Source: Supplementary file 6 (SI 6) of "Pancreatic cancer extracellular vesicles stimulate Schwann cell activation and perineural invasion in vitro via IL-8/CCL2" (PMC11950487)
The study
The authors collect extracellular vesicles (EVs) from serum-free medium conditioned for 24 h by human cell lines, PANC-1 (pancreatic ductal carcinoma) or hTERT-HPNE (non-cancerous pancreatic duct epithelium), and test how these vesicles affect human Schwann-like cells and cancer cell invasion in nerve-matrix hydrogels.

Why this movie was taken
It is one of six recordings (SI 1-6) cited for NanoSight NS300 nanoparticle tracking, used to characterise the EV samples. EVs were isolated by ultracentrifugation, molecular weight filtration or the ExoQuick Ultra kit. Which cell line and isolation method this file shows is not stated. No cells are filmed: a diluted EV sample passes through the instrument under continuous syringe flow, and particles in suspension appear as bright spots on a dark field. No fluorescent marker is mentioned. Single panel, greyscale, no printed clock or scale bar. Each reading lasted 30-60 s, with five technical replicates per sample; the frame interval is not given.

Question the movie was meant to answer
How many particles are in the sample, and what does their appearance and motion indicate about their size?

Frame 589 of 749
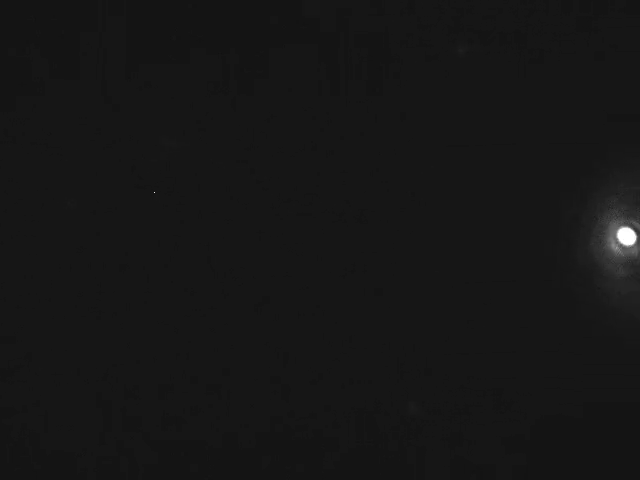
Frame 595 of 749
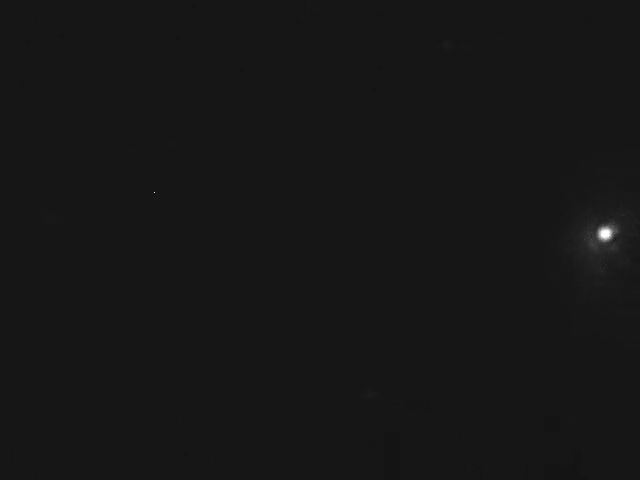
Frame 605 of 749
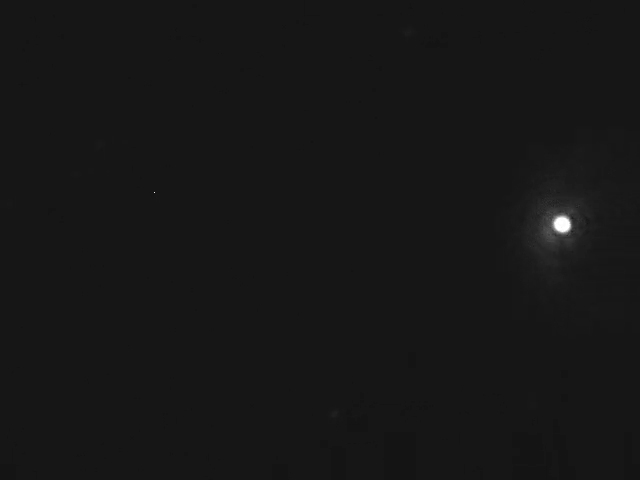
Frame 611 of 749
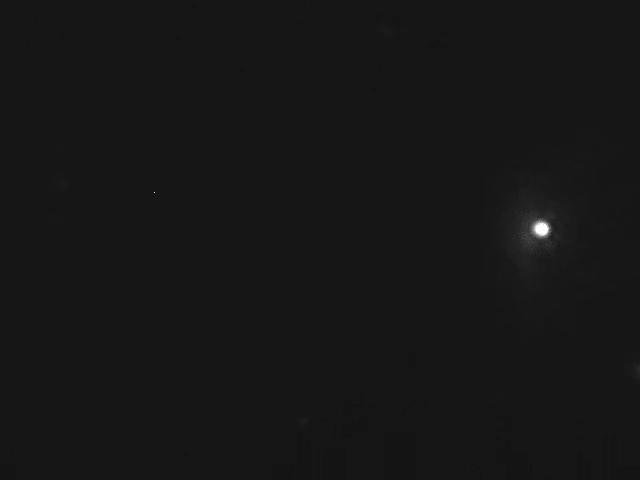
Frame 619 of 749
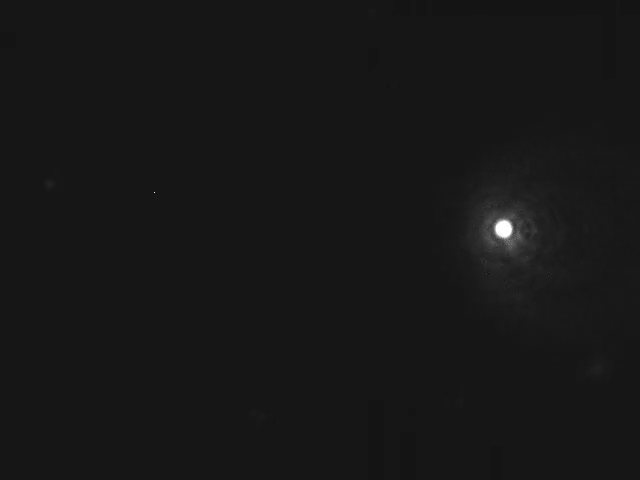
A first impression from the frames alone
Very strong scatterer flickers like a tumbling aggregate, and its flicker rate may be an independent size gauge. Frames: the particle repeatedly saturates, then collapses to a small spot and recovers within a few frames (629 and 643 against 620, 635 and 645). Faint neighbours show no matching dips, and the moderate newcomer is sometimes out of step. Established: an anisotropic particle scatters differently as it turns, and rotational diffusion time grows with the cube of diameter. In water it is well below a millisecond near 100 nm and about a tenth of a second near 1 micrometre. Inference: if frames are about 40 ms apart (not stated), flicker resolved over a few frames suggests something of order 1 micrometre, not an exosome-sized vesicle. That agrees loosely with its smaller sideways wander in the notes (three to four times the diameter of the faint particles). Ordinary tracking uses translation only; intensity autocorrelation from the same file could separate aggregates from round vesicles.

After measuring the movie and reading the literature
A bright particle flickers, but cannot be sized
One unusually bright particle in a vesicle sample really does flare and dim independently of its neighbours, perhaps because it is a lopsided clump turning in the laser light, but the flicker is too fast for the available frames to serve as a size gauge, and about a quarter of other trackable particles in the sparse films of the study flicker as strongly or less reliably so.

Not testable here: whether round beads flicker equally, whether polarisation matters, and the 40 ms correlation. The flicker-time test that could be run came out null. The cause is therefore inferred.

What is seen: near the end of SI 6 one very bright particle crosses the field and repeatedly collapses and recovers between frames 589 and 665. Its unsaturated halo varies 8.3-fold over 39 samples. The background is constant, none of three simultaneously tracked neighbours follows it, and four of five tracks through the same region are steady, the exception being very faint. A pulsing laser or patchy light sheet is unlikely. It diffuses at 0.84-1.10 um2/s against 3.56 for faint particles, three to four times slower. With an assumed pixel size it is about 0.4-0.6 um, although its later segment gives 875 nm (437-1464).

A lopsided particle or clump turning by Brownian motion is the most economical reading. Its spot is hardly elongated, so shape is not observed.

The size gauge is not supported. At 80 ms sampling, successive brightness values are uncorrelated within error (halo 0.17, core 0.04). A half-micrometre sphere should lose orientation in 15-45 ms, below the sampling; a simulated 1 um particle would have given so low a value in only 1-11% of runs. The data mildly disfavour 'order 1 micrometre' and measure no rotation time. Other strong flickerers show lag-1 from -0.13 to 0.54 without order by size.

Flicker is also common. Strong flicker occurs in 5 of 16 measurable tracks in SI 6, 6 of 17 in SI 5, 4 of 40 in SI 4 and 23 of 90 in crowded SI 2 (visible in SI 5). In the three sparse movies all 15 flickerers diffuse slowly (D at most 2.22). Yet the rank correlation with diffusion holds only in SI 6 and SI 5, not in SI 4 or SI 2, and is partly shared with brightness. Flicker strength is at best an untested shape flag.

The source paper reports only sizes and concentrations: NanoSight text, Figure 1 schematic, Figure 2; no supplementary documents exist. The principle, rotational diffusion from scattered-intensity autocorrelation with cubic size dependence, is published for single gold nanorods (PMC10339794) and as rotational rate in DLS (PMC13084620). An EV protocol says NTA cannot tell aggregates from large EVs (PMC3760643). What is left is a new instance of known physics, and a modest case for testing flicker strength on beads and doublets.

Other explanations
1. Movement in depth, focus or uneven light sheet (12%). Against: in 80 ms the rms step in depth is about 0.4 um (inference), small beside the roughly 10 um depth of view (recalled), and 4 of 5 same-path tracks are steady. For: it fades after f665; no same-path track was of the same brightness or height in depth.
2. Interference between two close or tethered scatterers, or with stray light (12%). Fringes between bright neighbours are visible in SI 1. In SI 6 the flickering tracks had no tracked neighbour within 60 px, but a sub-resolution pair cannot be told from an aggregate.
3. Large nearly round particle with internal irregularity (4%): many angular lobes would flicker faster than 1/6Dr, weakening any sizing from flicker. Untested.
4. Laser, exposure or codec flicker (2%). Against: constant background, unmatched neighbours. Compression does truncate faint halos.

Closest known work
Nearest opened: PMC10339794 (passages): single gold nanorods in water, autocorrelation of scattered intensity gives rotational diffusion, stated to scale as 1/L^3 and so to be more size-sensitive than translation. Same principle as the proposed gauge; differs in particles, polarised confocal detection and microsecond times.
PMC13084620 (passages): rotational and translational diffusion on standard single-angle DLS; rotational rate 6Dr; warns few aggregates can dominate. Ensemble, not video.
PMC10912601 (passages): shape from contrast of intensity fluctuations; ensemble, structured polarisation.
PMC6600421 (passages): NTA scattering intensity per tracked particle shows aggregates; not fluctuation in time.
PMC3760643 (passages): 'NTA cannot distinguish EV aggregates from large EVs'; no flicker passage returned.
PMC9119850 (passages): interferometric NTA for size and refractive index; only references matched my words.
PMC7235079 (passages): NTA of bullet-shaped virus; shape from electron microscopy.
PMC5429696 (abstract only): disc luminescence varies three-fold with orientation.
Left as new: only the instance in EV NTA videos and the tally of flickering tracks. Flicker of non-spherical particles in NanoSight is, from memory, familiar to users; I found no paper to cite.

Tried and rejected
Global illumination dips: rejected. Fixed positions in the light sheet: not supported by 4 of 5 path tracks. Flicker time as size gauge: null, weak upper bound only. Higher lag-1 of 0.42 on the whole track to f709 includes the slow fade after f665 and was not used; it counts against a purely fast process. Other strong flickerers give lag-1 from -0.13 to 0.54 with no clear order by size, also against the gauge. Covariance diffusion estimator gave negative noise variances on short tracks; plain drift-subtracted y steps used instead. Core photometry in SI 1/SI 3 is saturated, giving falsely small CV 0.03-0.1. 40 ms correlation untested: even frames absent.

